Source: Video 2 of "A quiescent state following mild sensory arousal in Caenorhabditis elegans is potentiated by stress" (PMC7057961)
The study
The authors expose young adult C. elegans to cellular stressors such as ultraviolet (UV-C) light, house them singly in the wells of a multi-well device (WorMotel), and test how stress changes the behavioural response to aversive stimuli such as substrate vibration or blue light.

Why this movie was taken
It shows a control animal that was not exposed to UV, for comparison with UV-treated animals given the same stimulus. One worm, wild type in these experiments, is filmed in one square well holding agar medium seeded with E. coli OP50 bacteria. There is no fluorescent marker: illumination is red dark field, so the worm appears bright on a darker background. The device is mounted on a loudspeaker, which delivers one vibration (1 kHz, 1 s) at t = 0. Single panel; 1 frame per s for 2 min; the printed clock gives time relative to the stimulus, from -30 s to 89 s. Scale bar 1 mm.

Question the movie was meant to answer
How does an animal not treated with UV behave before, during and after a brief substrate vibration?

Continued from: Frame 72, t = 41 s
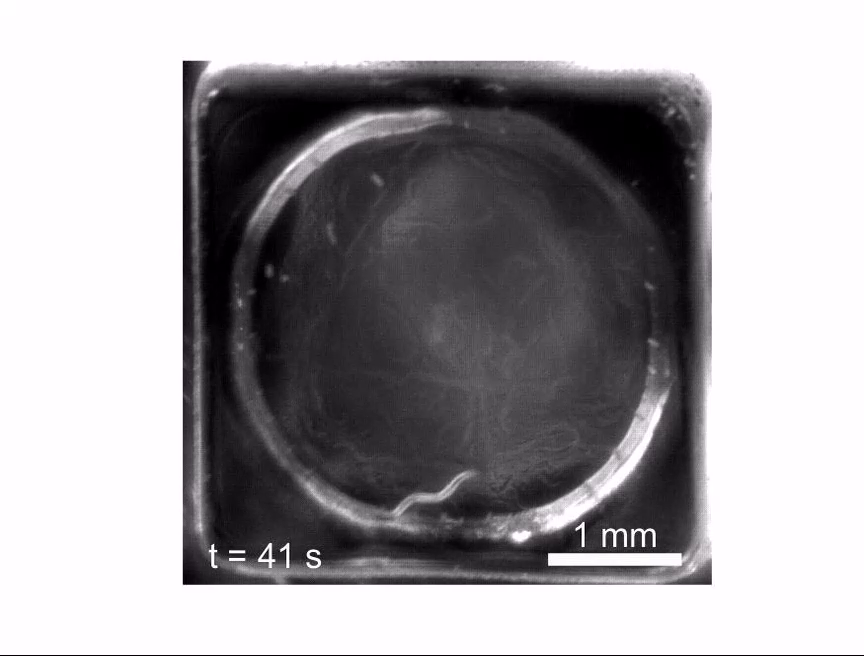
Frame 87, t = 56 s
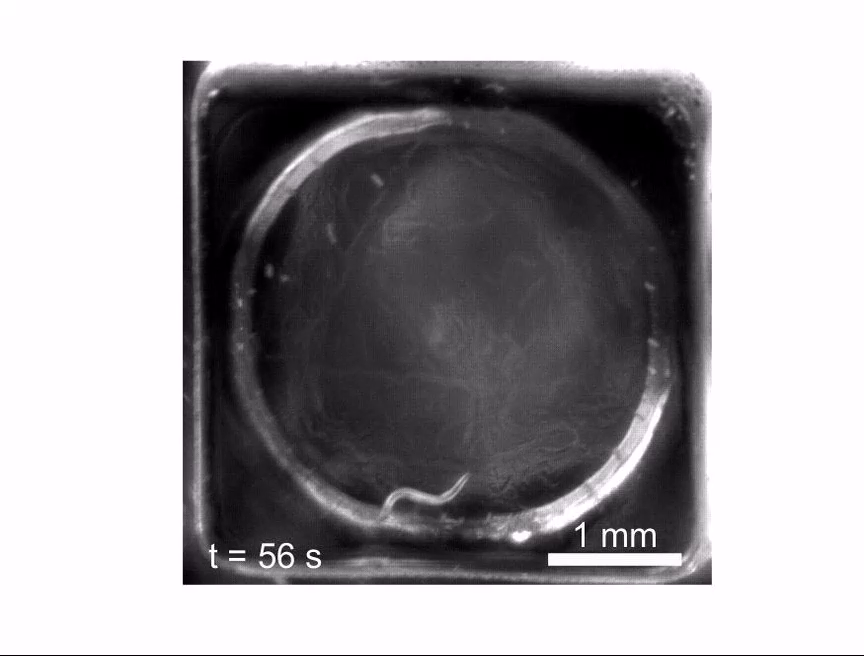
The worm makes a small reversal about 50 s after the vibration, then crawls forward again, a switch in motor state with no new stimulus. From 41 to 44 s the head extends about 0.15 mm along the rim, and the body then nearly stalls until 48 s. By 51 s head and tail have retreated 0.1-0.15 mm, the head has come clear of the rim, and the tail has laid down a new bend, as expected if AVA drives A-type motor neurons. The retreat is far shorter than the escape run and ends without an omega turn.

By 54 s forward crawling has resumed, and by 56 s the head has bent steeply onto the rim. The tail is almost back where it stalled, so the cycle mainly changes heading.

This weakens my 41 s view that the rim provokes only local head withdrawal: nose-touch neurons such as ASH and FLP may have triggered the reversal, although a spontaneous one is equally possible. It resembles the small pre-stimulus reversal, so it fits awake baseline behaviour.

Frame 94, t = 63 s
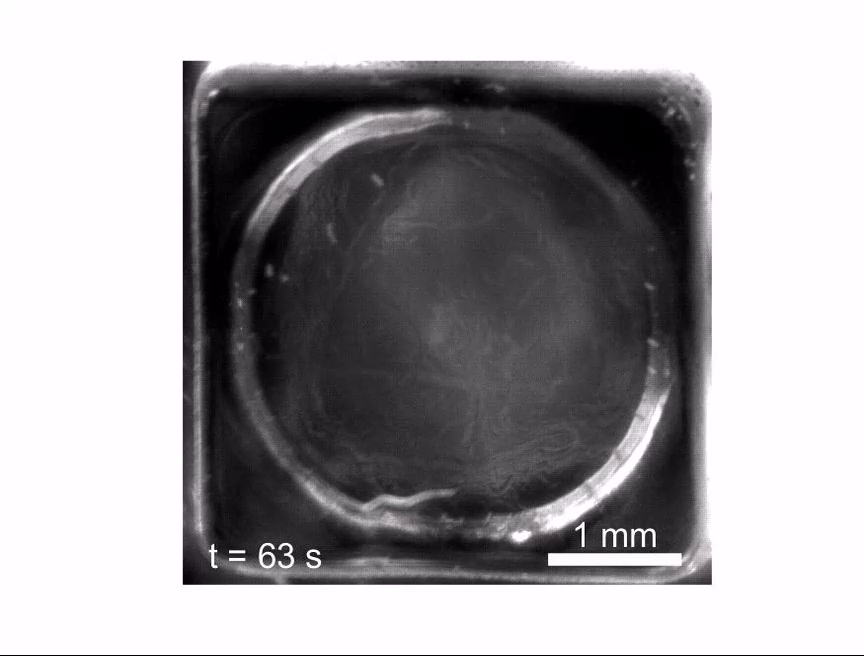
The worm returns to slow forward creeping about a minute after the vibration and steers along the rim instead of across it, with no second reversal after this rim contact. The tail advances only about 0.15 mm in 7 s, roughly 0.02 mm/s, close to the pre-stimulus pace. It barely moves until 58 s, while the head draws back slightly on the rim. By 60 s the head has swung off and extended about 0.2 mm along the rim. The tail then follows until 62 s, and the worm almost stops by 63 s.

The deep body wave flattens as the rear is drawn along, which fits weak B-type motor drive generating only shallow new bends. By 62-63 s the head has bent back to the rim, which may hide its tip.

The head's redirection probably reflects SMD and RMD steering, perhaps biased by nose-touch input. Contact here did not evoke a reversal, so the rim is not a reliable trigger. The worm still looks awake and dwelling.

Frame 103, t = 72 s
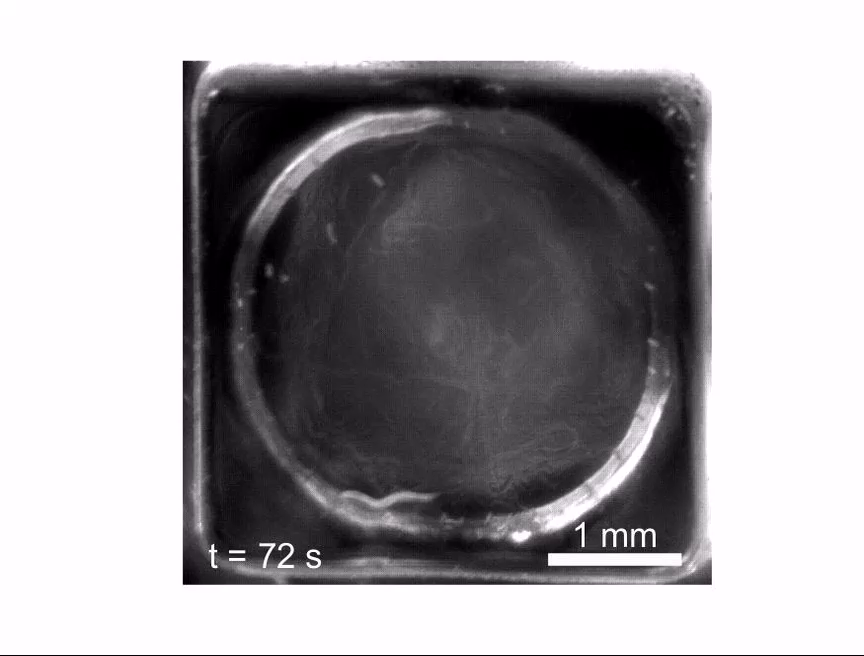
The worm continues its slow, intermittent forward creep along the rim, then pauses again, keeping the baseline-like pattern more than a minute after the vibration. Head and tail each advance about 0.15-0.2 mm in 9 s, near 0.02 mm/s. The head leads, swinging from the rim to run along it between 64 and 68 s, and the tail is drawn up in steps, mostly at 64-66 s and 68-69 s. From 69 to 72 s the body hardly travels.

The nearly flat posture at 63 s gives way to a clearer wave of alternating bends, which persists through the pause. The head probably seeded these bends as SMD and RMD steered it, and B-type motor neurons with proprioceptive coupling passed them tailward before AVB drive weakened. Muscle tone could then hold the shape.

Rim contact again produces no reversal. The pause is short and fits dwelling on food, so the worm gives no sign of lasting vibration-induced arousal or of sleep-like quiescence.

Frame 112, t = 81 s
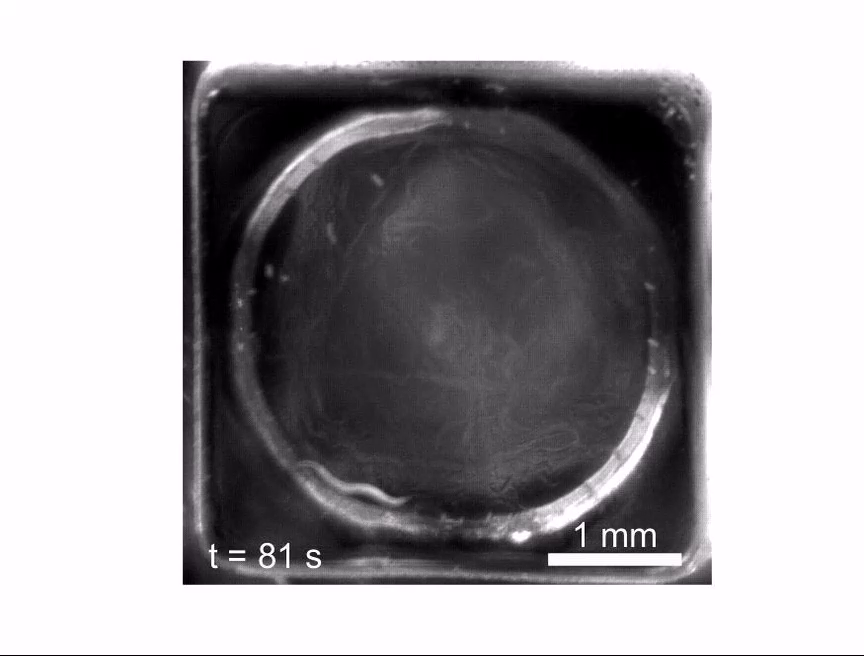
The worm makes another small spontaneous reversal, then a brisk forward bout on a corrected heading, the same reverse-and-redirect cycle seen near 51 s. Between 73 and 75 s the body backs up roughly 0.1 mm, the tail lays down a new, steep bend, and the head withdraws and comes clear of the rim, as expected if AVA briefly drives A-type motor neurons. The retreat is short and ends without an omega turn.

Forward crawling has already resumed by 76 s as the head swings inward, away from the rim, and by 79 s the head bends back to run along it. By 81 s the tail has gained about 0.25 mm and the head about 0.4 mm since 76 s, roughly 0.05-0.08 mm/s, comparable to the bout near 31 s. AVB and B-type drive has probably rebounded, with SMD and RMD reorienting the head.

The rim contact before 72 s may have provoked this retreat after a delay through nose touch, though a spontaneous switch is equally plausible. The bout's lateness does not rule out lingering vibration arousal either, because tap-evoked arousal can last up to 2 min in other work (PMC6162336).

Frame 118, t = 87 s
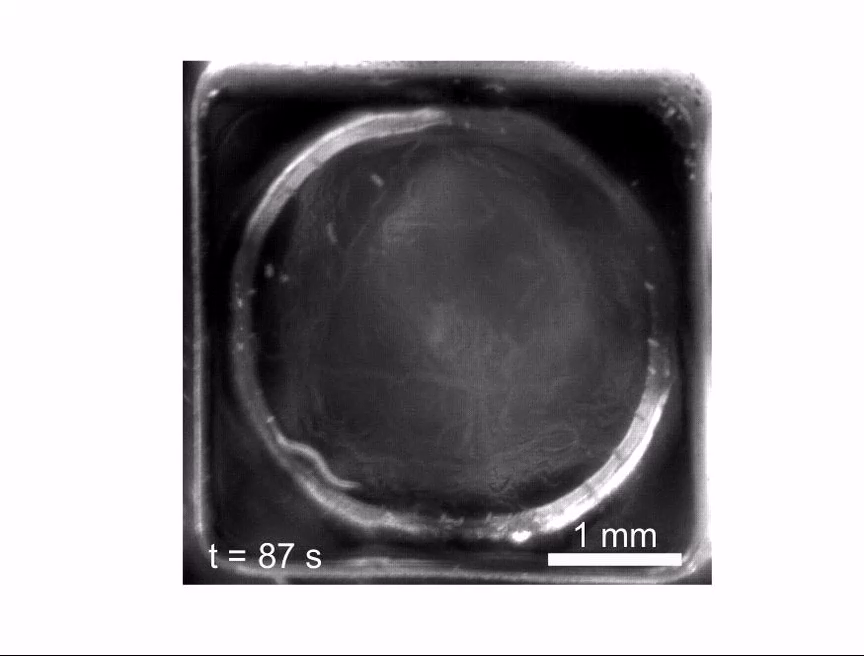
The worm sustains its forward bout to 87 s, so the drive that followed the small reversal has not yet lapsed into another pause. The tail advances about 0.4 mm in 6 s, roughly 0.065 mm/s, and speeds up to about 0.1 mm/s in the last second. The average is about three times the slow creep, but less than half the speed of the escape reversal.

The rear follows the body's track while bends pass tailward, consistent with steady AVB and B-type motor drive coupled by proprioception. The head reaches the rim and continues along it, probably steered by SMD and RMD. A bright spot on the rim at 87 s, joined to the body by a paler neck, is probably its tip, though the rim hides much of the outline.

Forward travel continues despite apparent rim contact, again showing that contact does not reliably trigger reversal. This looks like a swing from dwelling toward roaming, not a renewed vibration response. Nearly 90 s after the stimulus, the unstressed worm is awake and mobile, with no sleep-like quiescence.

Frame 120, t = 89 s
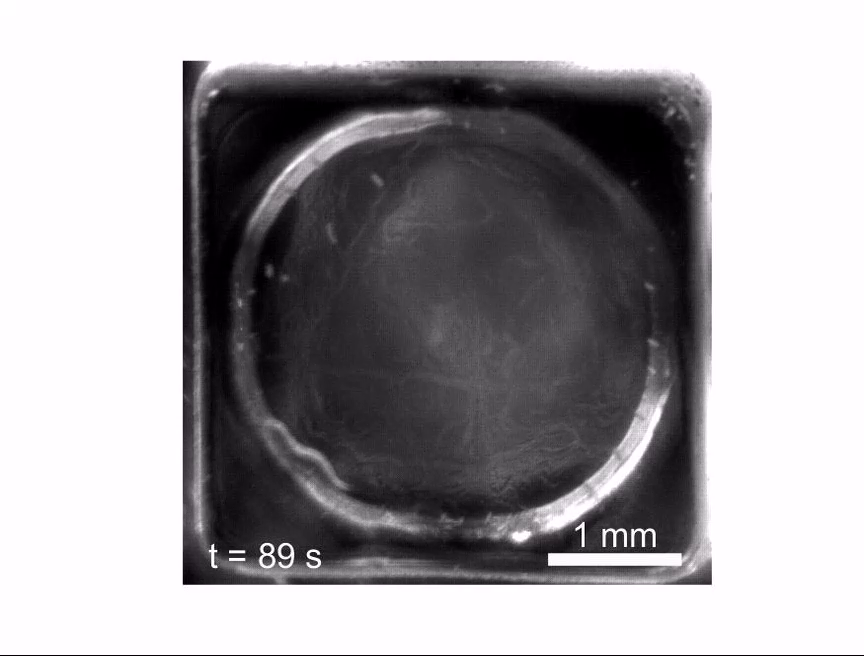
The worm keeps crawling forward to the end of the movie, though its bout eases abruptly. The tail advances only about 0.08 mm in 2 s, roughly 0.04 mm/s, and the body as a whole about half that, against about 0.1 mm/s in the second before. AVB and B-type drive is probably weakening, but two seconds cannot show whether a pause is coming. The tail's outward hook straightens as it is drawn into the path of the body ahead, as expected for forward travel.

By 89 s the front of the body bends outward onto the rim, probably through SMD and RMD steering. The bright spot seen at 87 s is gone by 88 s, when the front body occupies that place, which supports its being the head tip; the rim still hides the nose.

In this unstressed worm, a vigorous reversal and omega turn around the vibration gave way to stop-start, awake locomotion. The record shows no sustained quiescence, though the spontaneous retreat before 0 s leaves the exact response onset uncertain.

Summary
A crawling *C. elegans* moves by passing dorsoventral bends along its body. From other work, AVA-driven A-type motor neurons power reversal, AVB-driven B-type neurons power forward crawling, and touch receptor neurons sensing vibration bias this choice, usually toward reversal in adults (PMC3750945).

From -30 to about -4 s the worm creeps forward intermittently at roughly 0.01-0.02 mm/s, with a 7 s halt from -16 to -9 s, consistent with dwelling on food. It retreats about 0.1 mm from the rim by -2 s and nearly stops at -1 s. At 0 s, when the well itself is visibly jolted, it is reversing at about 0.1 mm/s, reaching 0.15-0.2 mm/s by 2-6 s, well after the 1 s stimulus ends. At 6-10 s it makes an omega turn that points the head in roughly the direction of retreat. It halts at 10-11 s and then goes forward at only about 0.03 mm/s to 17 s.

The worm then crawls stop-start along the rim, with a bout near 31 s, short reversals at 49-51 and 73-75 s, and another forward bout from about 76 s that peaks near 87 s and eases by 89 s.

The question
The movie answers the question clearly for this animal's overall behaviour, but only partly for response onset. Before vibration, the untreated worm is awake and creeping slowly (-30 to -4 s). During it, the worm backs up without freezing (0-1 s). Afterwards, it continues a fast reversal (3 and 5 s), executes an omega turn (6-10 s), and slows into intermittent crawling (17, 26 and 63 s), still mobile at 89 s. No sustained quiescence appears: its longest later stall, about 5 s near 44-49 s, is no longer than the halt before the stimulus. The small reversal before 0 s means the stimulus may have strengthened or extended an existing backward state.

The paper's companion movies put this in context. A UV-treated animal responds and is then marked quiescent from 4 to 19 s, but another untreated animal is also marked quiescent from 4 to 13 s after its response. Staying mobile is therefore one normal outcome rather than a fixed rule, and single trials cannot give response latency, probability or the size of a UV effect.

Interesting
1. The worm had just backed up and paused when stimulated. Prior motor state may shape the size of the response. The early retreat is clear, but its influence is a guess. Vibration could be triggered during forward, paused or reversing states, with AVA calcium imaging and unstimulated controls.

2. The animal follows the rim, and its short reversals near 50 and 74 s come after apparent contact, though other contacts produce none. Nose touch through ASH, FLP or OLQ may redirect it probabilistically. Confidence is moderate for the rim-following and low for the cause. Wells without a rim, or worms with these neurons ablated or silenced, would test this.

3. Locomotion does not decay smoothly: bouts near 31 s and after 76 s exceed pre-stimulus creep, and from 20 to 89 s the body averages about 0.03 mm/s against just under 0.02 mm/s before. These could be spontaneous dwelling-roaming swings or lingering arousal, which after taps can last up to 2 min through FLP-20 peptides from touch neurons (PMC6162336). Confidence in the bouts is high, but their cause is unresolved. Long recordings of many stimulated and sham-stimulated worms, with FLP-20, serotonin and PDF signalling mutants, could separate these.

